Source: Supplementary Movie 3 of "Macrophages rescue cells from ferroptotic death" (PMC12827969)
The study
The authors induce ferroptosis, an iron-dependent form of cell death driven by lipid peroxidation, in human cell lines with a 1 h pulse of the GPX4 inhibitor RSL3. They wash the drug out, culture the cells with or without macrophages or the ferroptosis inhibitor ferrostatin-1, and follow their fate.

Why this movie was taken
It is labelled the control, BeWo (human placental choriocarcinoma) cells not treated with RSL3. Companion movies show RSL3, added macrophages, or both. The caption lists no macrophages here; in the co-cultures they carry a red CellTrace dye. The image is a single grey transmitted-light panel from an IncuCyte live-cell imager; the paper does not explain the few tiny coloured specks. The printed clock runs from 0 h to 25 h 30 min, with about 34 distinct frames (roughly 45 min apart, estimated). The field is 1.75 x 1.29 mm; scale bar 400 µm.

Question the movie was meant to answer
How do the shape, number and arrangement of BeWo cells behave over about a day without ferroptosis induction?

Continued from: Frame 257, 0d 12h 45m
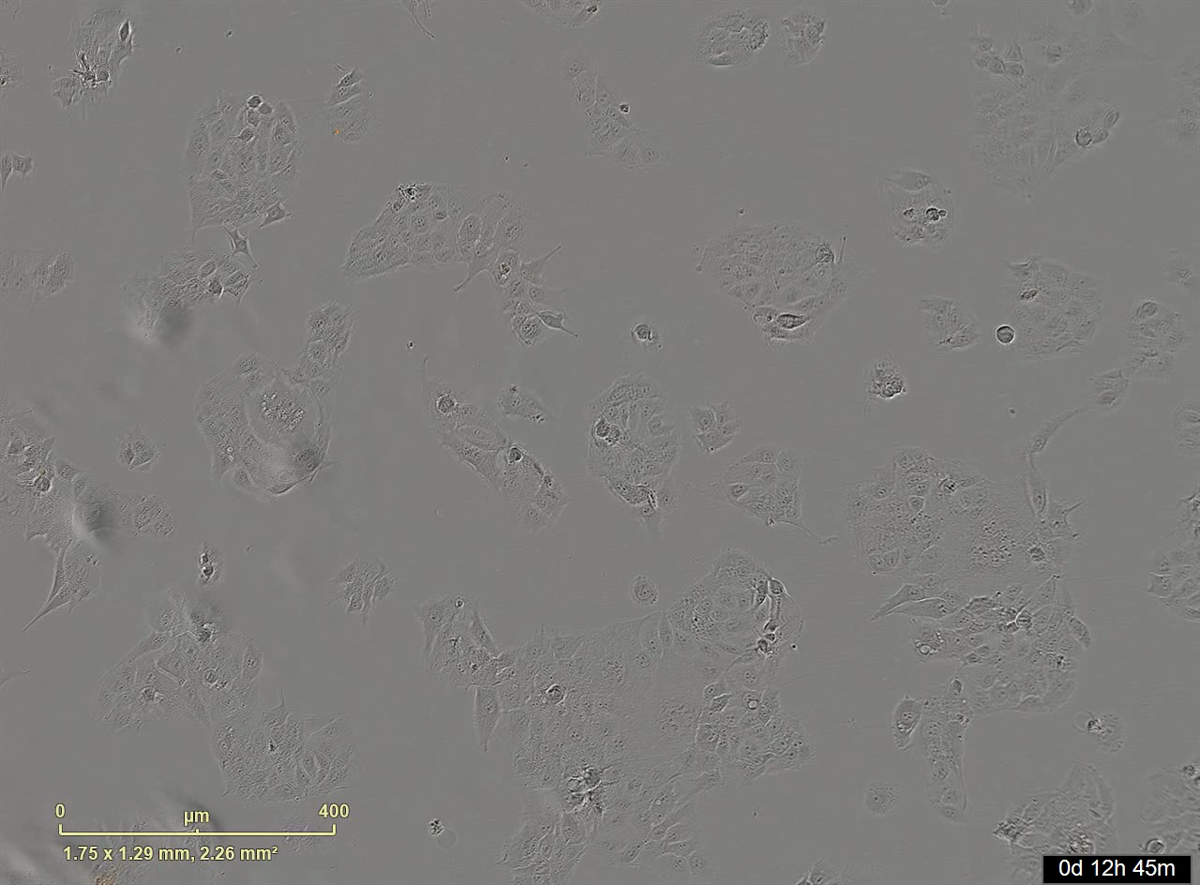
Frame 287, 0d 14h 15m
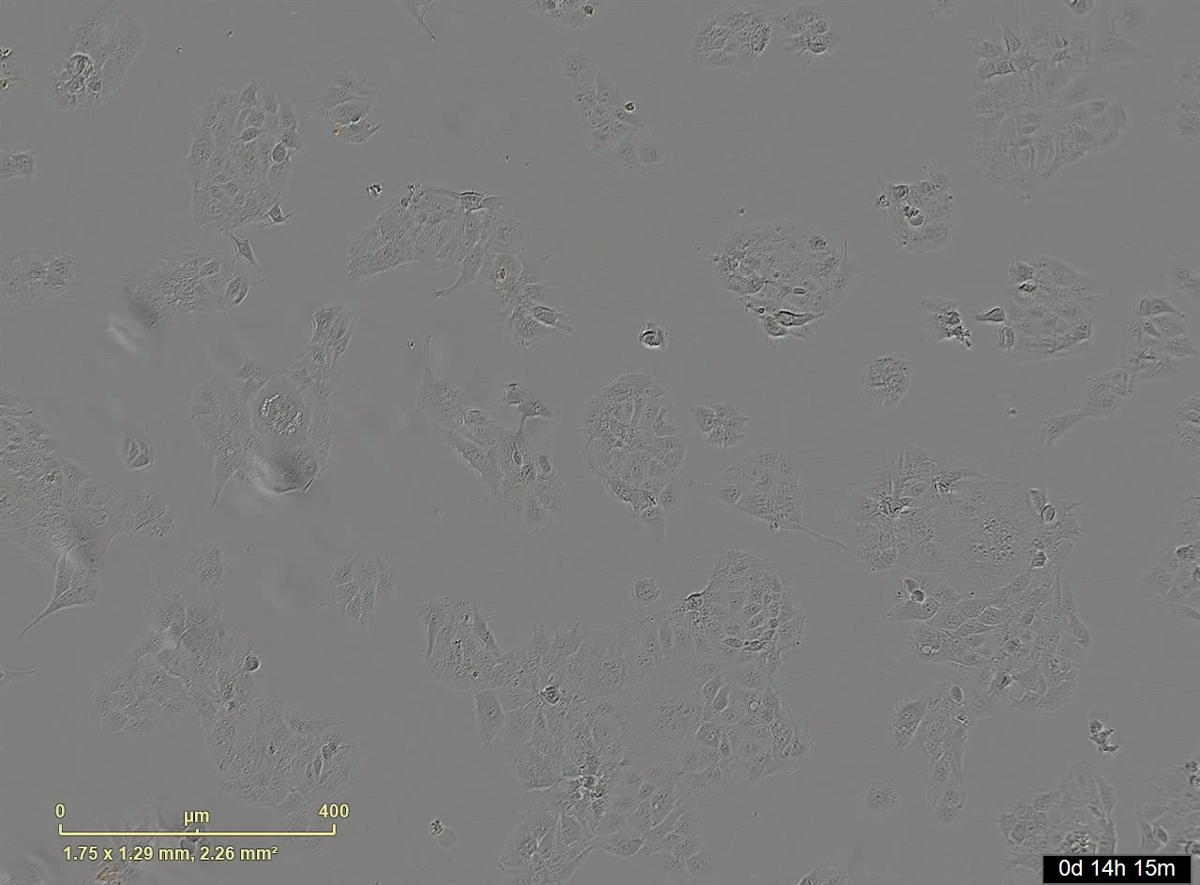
The BeWo cells complete another clear division: the sphere between two right-hand groups split into a tight doublet by 13 h 30 min and now lies as two separate, angular daughters, so rounding, cytokinesis and re-adhesion took no more than about 90 min once it was fully round. The solitary sphere near the centre also split, into two spheres by 13 h 30 min, and the pair is now pressed into one compact, refractile mass. The knobbly right-central group and the compact lower-left bodies had both flattened by 13 h 30 min and stayed attached, so blebbing death is now unlikely there.

The link I described to the large right-hand island was brief. Its bridging cell apparently withdrew and balled up, and two compact cells now sit at that margin, probably daughters.

In the ring-like island, the central cell has narrowed and its vesicles have gathered into an arc beside the nucleus; the lower rim is still veiled by out-of-focus material. Similar blur has left the island to its left, revealing intact cells.

Dark, lobed bodies in the small right-hand group and a separate lower-right cluster could be daughters or fragments; loss still looks sporadic.

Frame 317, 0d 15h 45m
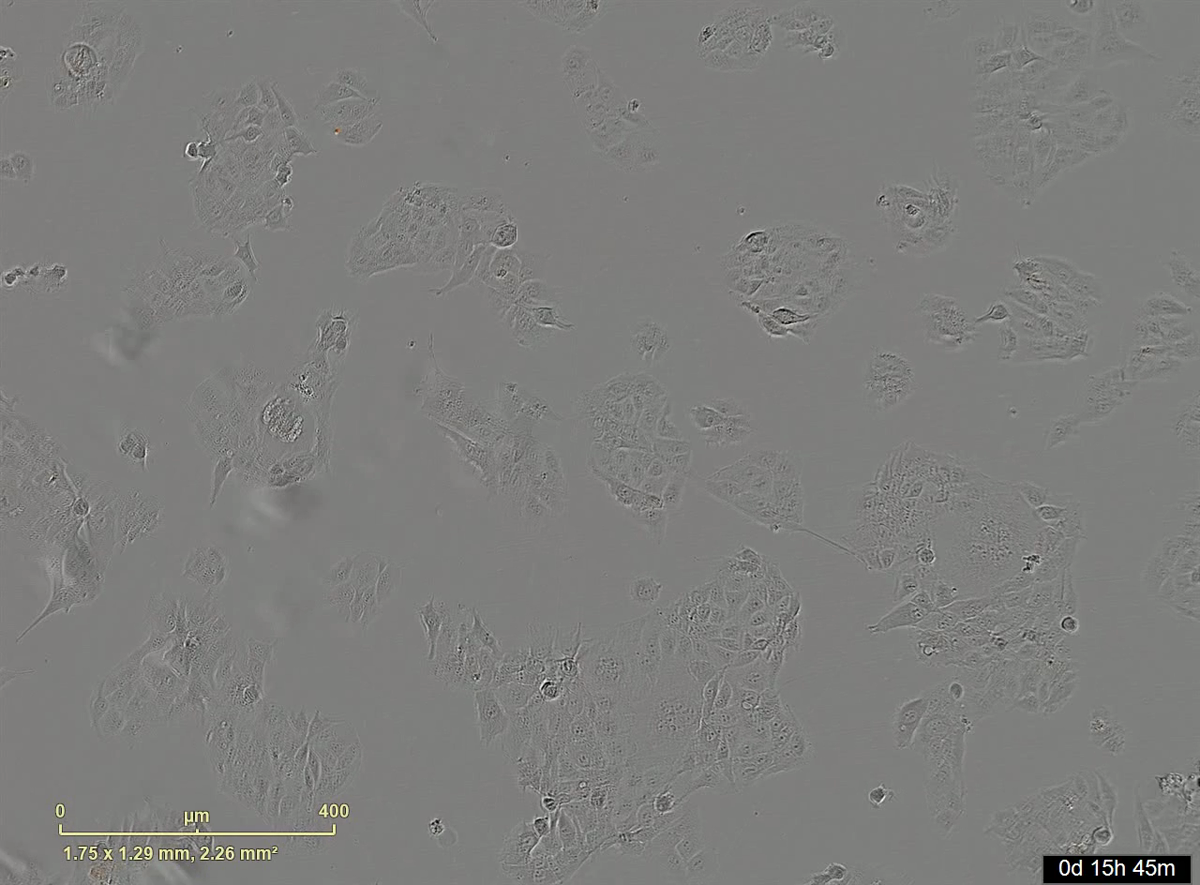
The BeWo cells continue to contract and respread reversibly, and two suspected deaths now look like living cells. The dark, lobed bodies in the small right-hand group and the separate lower-right cluster have flattened into attached patches, favouring contraction or division over fragmentation. The compact pair near the centre also respread by 15 h, completing its division. In the lower-left island, two balls joined by a taut strand appeared at 15 h and had largely flattened by 15 h 45 min; two cells pulling on a shared attachment is likely, cytokinesis possible.

In the ring-like island, the cells of the lower rim are clear and flat now that the out-of-focus blur has passed beyond them onto bare substrate. The central cell remains intact, its vesicles packed into a dense crescent.

A long process, already reaching outward at 12 h 45 min, now links the small group to the large right-hand island. New spheres there and in the upper-central island suggest mitosis. At the lower-right corner a dark, irregular clump that formed by 15 h persists and may be dying cells; compact bodies at the left edge remain ambiguous.

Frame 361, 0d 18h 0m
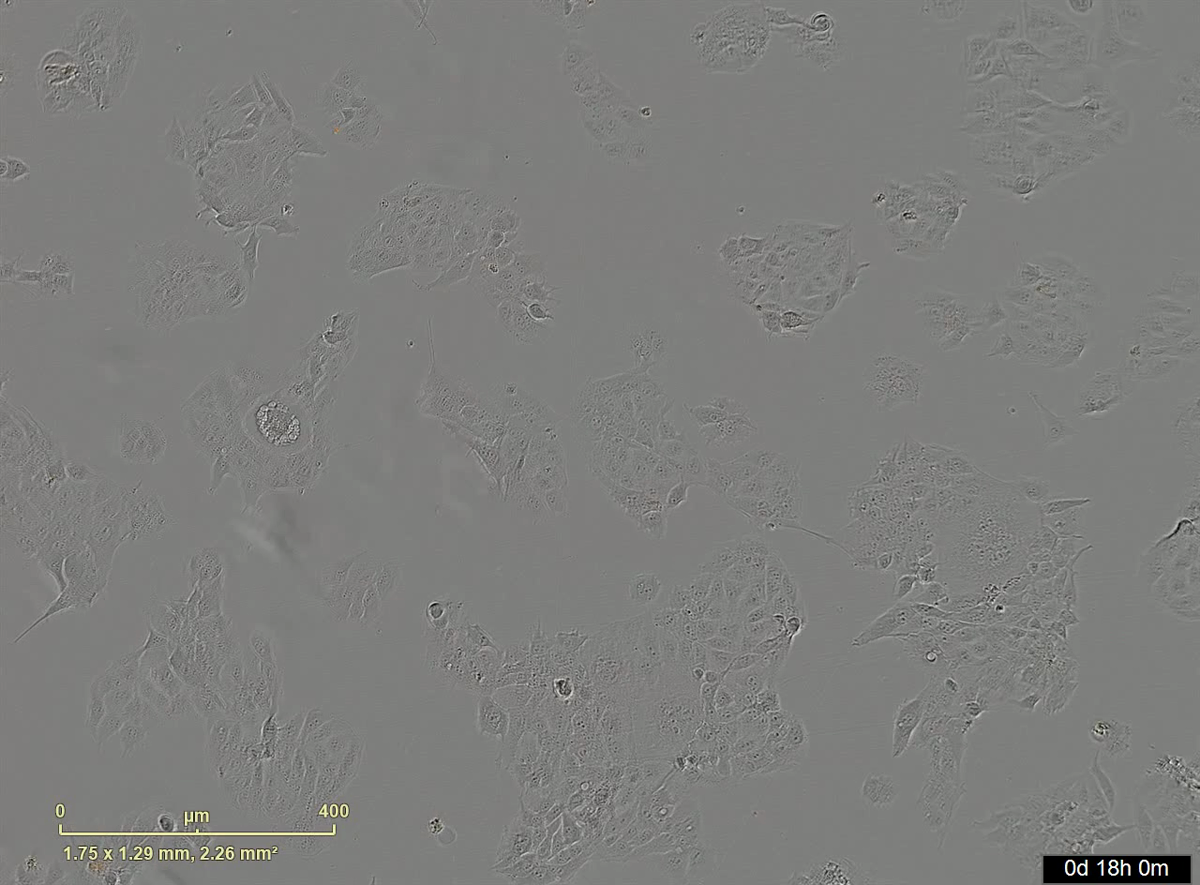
The BeWo cells are knitting small groups into larger islands while division continues. A small isolated group above the lower-left island extended a process towards it by 16 h 30 min, and spread cells now bridge the gap. The thin link to the large right-hand island has persisted too, but near the right edge one cell has separated from its strand-like group, so cohesion is dynamic.

The upper-central island's sphere became a probable doublet by 16 h 30 min, then smaller angular cells, supporting mitosis. The ambiguous left-edge bodies flattened within 45 min, as did the isolated compact cells on the left and lower right, showing that they are viable. An elongated cell at the large lower island's upper-left corner is now a sphere, probably mitotic.

Inside the ring-like island, the vesicle crescent closed by 17 h 15 min into a coarse ring around a finer centre, within a rounder cell. Lipid droplets or swollen endolysosomes gathered around the nucleus are possible; stress or degeneration remains open. Granular bodies towards the lower right may be dying, without wider loss.

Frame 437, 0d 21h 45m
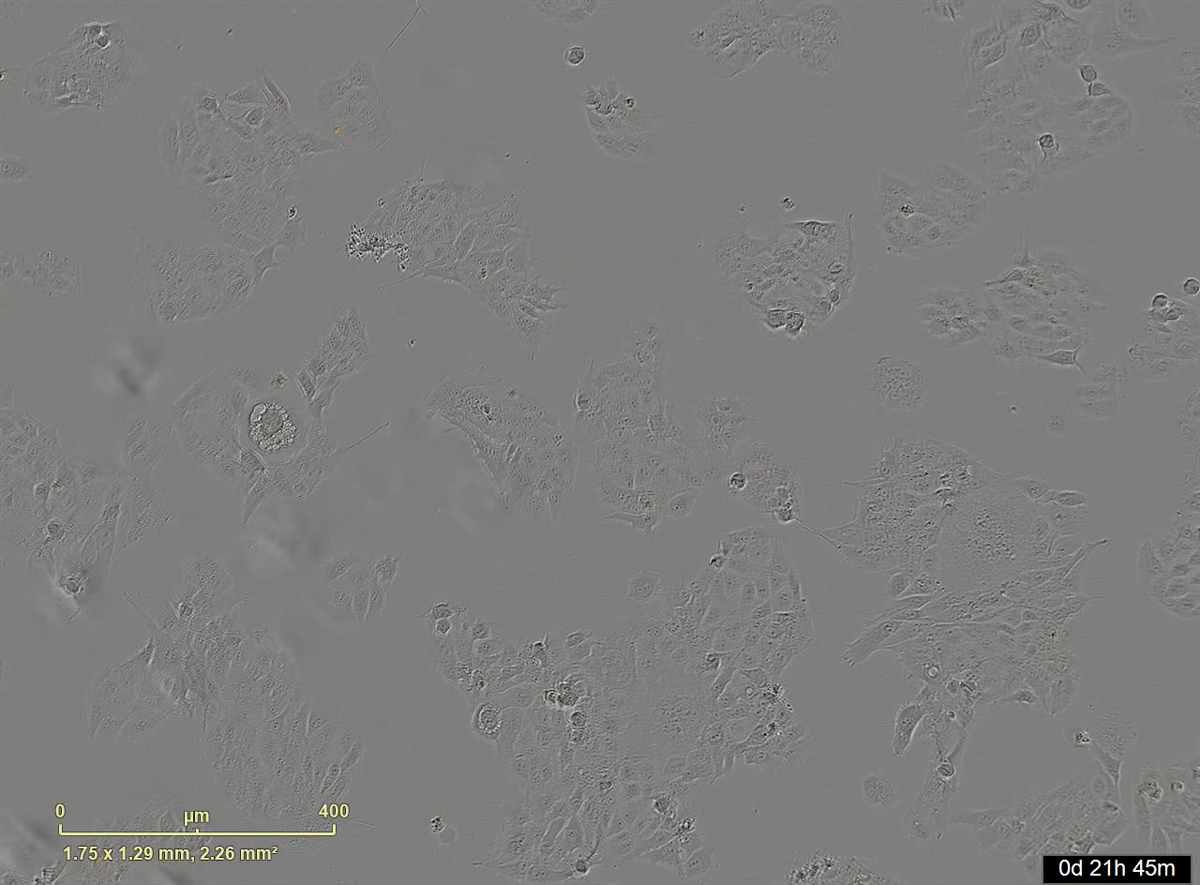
The BeWo cells are still dividing and spreading, but spontaneous death is now better supported. At the left tip of the island above centre, an apparently intact margin gave way between 20 h 15 min and 21 h to a cluster of dark, grape-like bodies that persists and has loosened into separate beads. One or more cells probably blebbed and fragmented there, perhaps by apoptosis. The adjoining sheet stays attached, so damage has not visibly spread. Dark, granular clusters have also persisted at the right of the large lower island since about 20 h and near the lower-right corner. In the small group near the top edge, by contrast, the compact bodies are spiky and still attached, so contraction is more likely.

The sphere at the large lower island's upper-left corner became a doublet by about 19 h 30 min, supporting mitosis, but its likely daughters remain compact. The lower-left island's long tip has retracted into a dark ball of uncertain fate.

Inside the ring-like island, the vesicle-filled cell keeps its intact outline, making rapid degeneration unlikely; stable storage vesicles or chronic stress could explain it. Below, a process extended by 19 h 30 min persists.

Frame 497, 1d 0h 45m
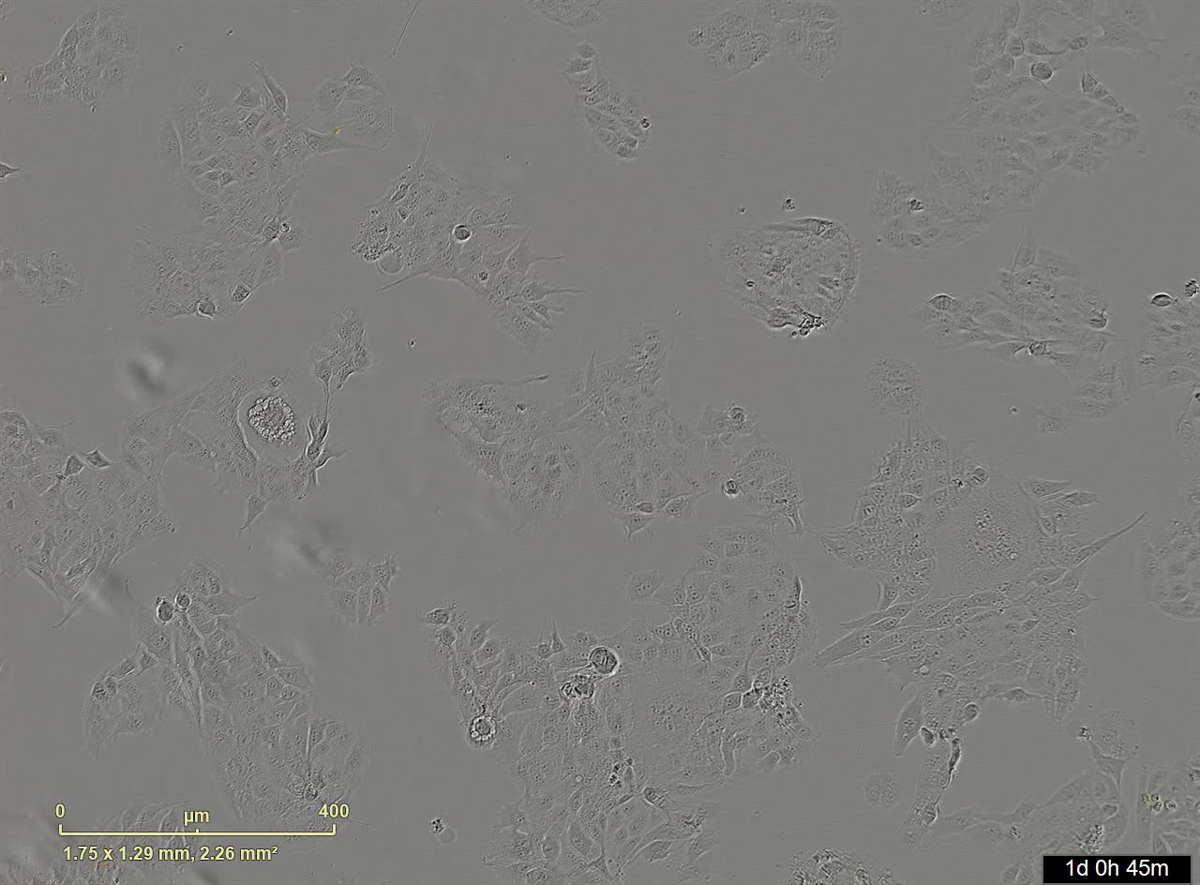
Most BeWo cells remain viable and contractile, but local death is now clear in places. The grape-like bodies at the left tip of the island above centre condensed, then by 23 h 15 min put out a pale blister that has swollen from about 20 to 40 µm beside the granular remains. A dying cell whose membrane no longer controls its volume would do this, and the dead-looking body near the bottom edge carries the same kind of blister. At the lower tip of the upper-right-central island, a compact cell broke into dark knobs by 24 h. The neighbouring sheets stay attached. The small group near the top edge now shows whole, compact cells, and the dark ball at the lower-left tip has respread into a point.

The ring-like island's right flank withdrew its long process, beaded into compact bodies by midnight, then became spindly, tethered cells, probably as actomyosin tension outpaced adhesion. Its vesicle-filled cell persists, and a second vesicle-laden cell stands out in the large lower island, so this state is not unique. Nearby, a broad cell with a large, nucleolated nucleus rounded into a large sphere by 22 h 30 min and has stayed round, suggesting prolonged mitosis of a polyploid cell.

The two central islands now touch, while the upper-right-central island has rounded its outline, possibly under rim tension.

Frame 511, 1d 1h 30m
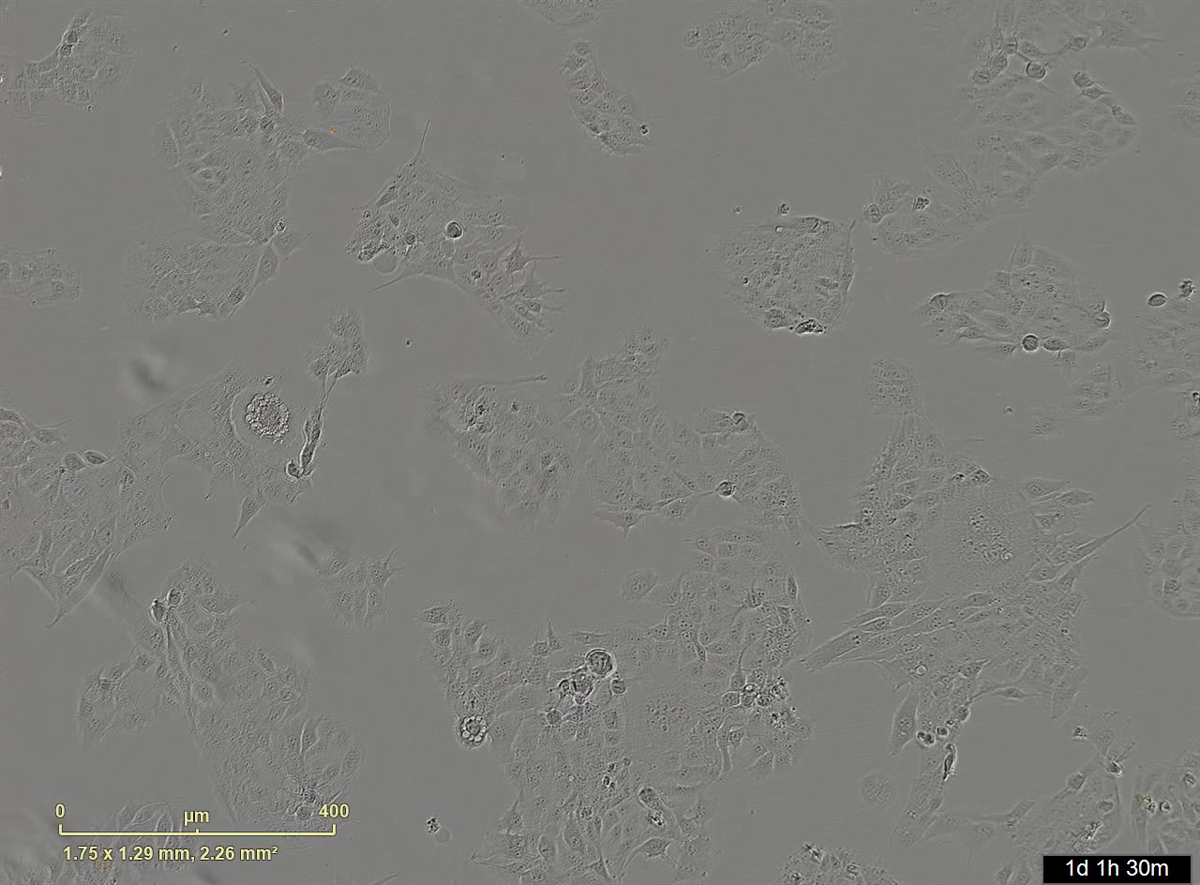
The BeWo cells finish the day attached, cohesive and still remodelling, with no spreading wave of death, which is the baseline expected with GPX4 left active. On the ring-like island's right flank, the spindly cells have withdrawn their side processes and drawn together into one thick strand with a ball at its base. Contractile tension probably aligned them, and the strand still holds the small group above. Both vesicle-laden cells keep their coarse ring of vesicles and intact outlines, favouring a stable storage or chronic stress state over rapid degeneration.

The large sphere in the lower island is still round after about three hours and looks more textured, so mitotic arrest or early death is now as plausible as slow division. A newly smooth sphere on the right-hand island's lower margin may be entering mitosis. The upper-right-central island's rounded outline was temporary: its right rim has become a straight, pointed strand, and the cell that broke up at its lower tip remains a dense, dark remnant. The blistered remains on the island above centre also persist, as do dark clusters in the large lower island. Some spontaneous death has therefore occurred, while living sheets beside it stay intact; I cannot give its rate or a net cell count.

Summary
BeWo cells grip the substrate, pull on it with actomyosin, hold neighbours through adhesion molecules and divide after rounding up. With GPX4 not inhibited, this system kept working for 25.5 h. At 0 h the cells formed separate islands and singles with wide gaps. From 45 min onward, cells rounded and respread asynchronously. Several became doublets and then flat neighbours: the upper-central cell (45 min to 2 h 15 min), the upper-left doublet (7 h 30 min to 8 h 15 min) and the right-hand sphere (12 h 45 min to 14 h 15 min). Small groups bridged gaps by about 18 h, and the central islands touched by 24 h 45 min. Cell-covered area rose about 1.4-fold, from roughly 40% to 56% of the field. Many dark or knobbly clusters later respread. A few cells probably did die: an isolated cell near the bottom edge collapsed by 2 h 15 min and kept a pale blister from 5 h 15 min to the end, cells on the island above centre broke up by 21 h and then blistered, and a cell on the upper-right-central island broke up by 24 h.

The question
Without ferroptosis induction, BeWo cells stay mostly flat, attached and cohesive. They round transiently, probably mostly for division, and their islands expand and join. Death is sporadic and local, more noticeable after about 20 h, with no spreading wave or mass detachment. In the companion movie with RSL3 alone, measured the same way, covered area falls from about 32% to 28% and most cells end as condensed bodies inside pale balloons. The movie answers clearly for shape and arrangement but partly for number: cells were not counted, some enter or leave the field, and spreading also increases area. Unlabelled images cannot identify every death or its type; the blistered remains here resemble the RSL3 deaths in shape, but shape alone does not show ferroptosis.

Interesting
1. A giant cell in the large right-hand island rounded at 6 h and respread by 8 h 15 min as two flat halves with a border that vanished by 9 h 45 min. One granular sheet with scattered nucleolus-like spots then held that place to the end, about 140 µm across. Failed cytokinesis in a polyploid cell fits best; fusion is less likely, since BeWo fusion is low without forskolin (PMC3261872). Moderately confident, because frames are 45 min apart. Nuclear and membrane reporters would separate failed division from fusion.

2. The large-nucleus cell inside the ring-like island was present from the start. It gathered vesicles from about 10 h 30 min into a ring that persisted to the end, with a second such cell in the large lower island. Vesicle accumulation is fairly certain; storage or chronic stress is a guess. Lipid-droplet, lysosome and viability dyes would test it. If lipid, it could matter for ferroptosis sensitivity.

3. Marginal strands repeatedly tightened, beaded and respread, especially on the ring-like island's flank (5 h 15 min, 24 h, 25 h 30 min). Rim tension probably shapes islands; moderately confident. Laser-cutting strands or mild myosin inhibition would test this.

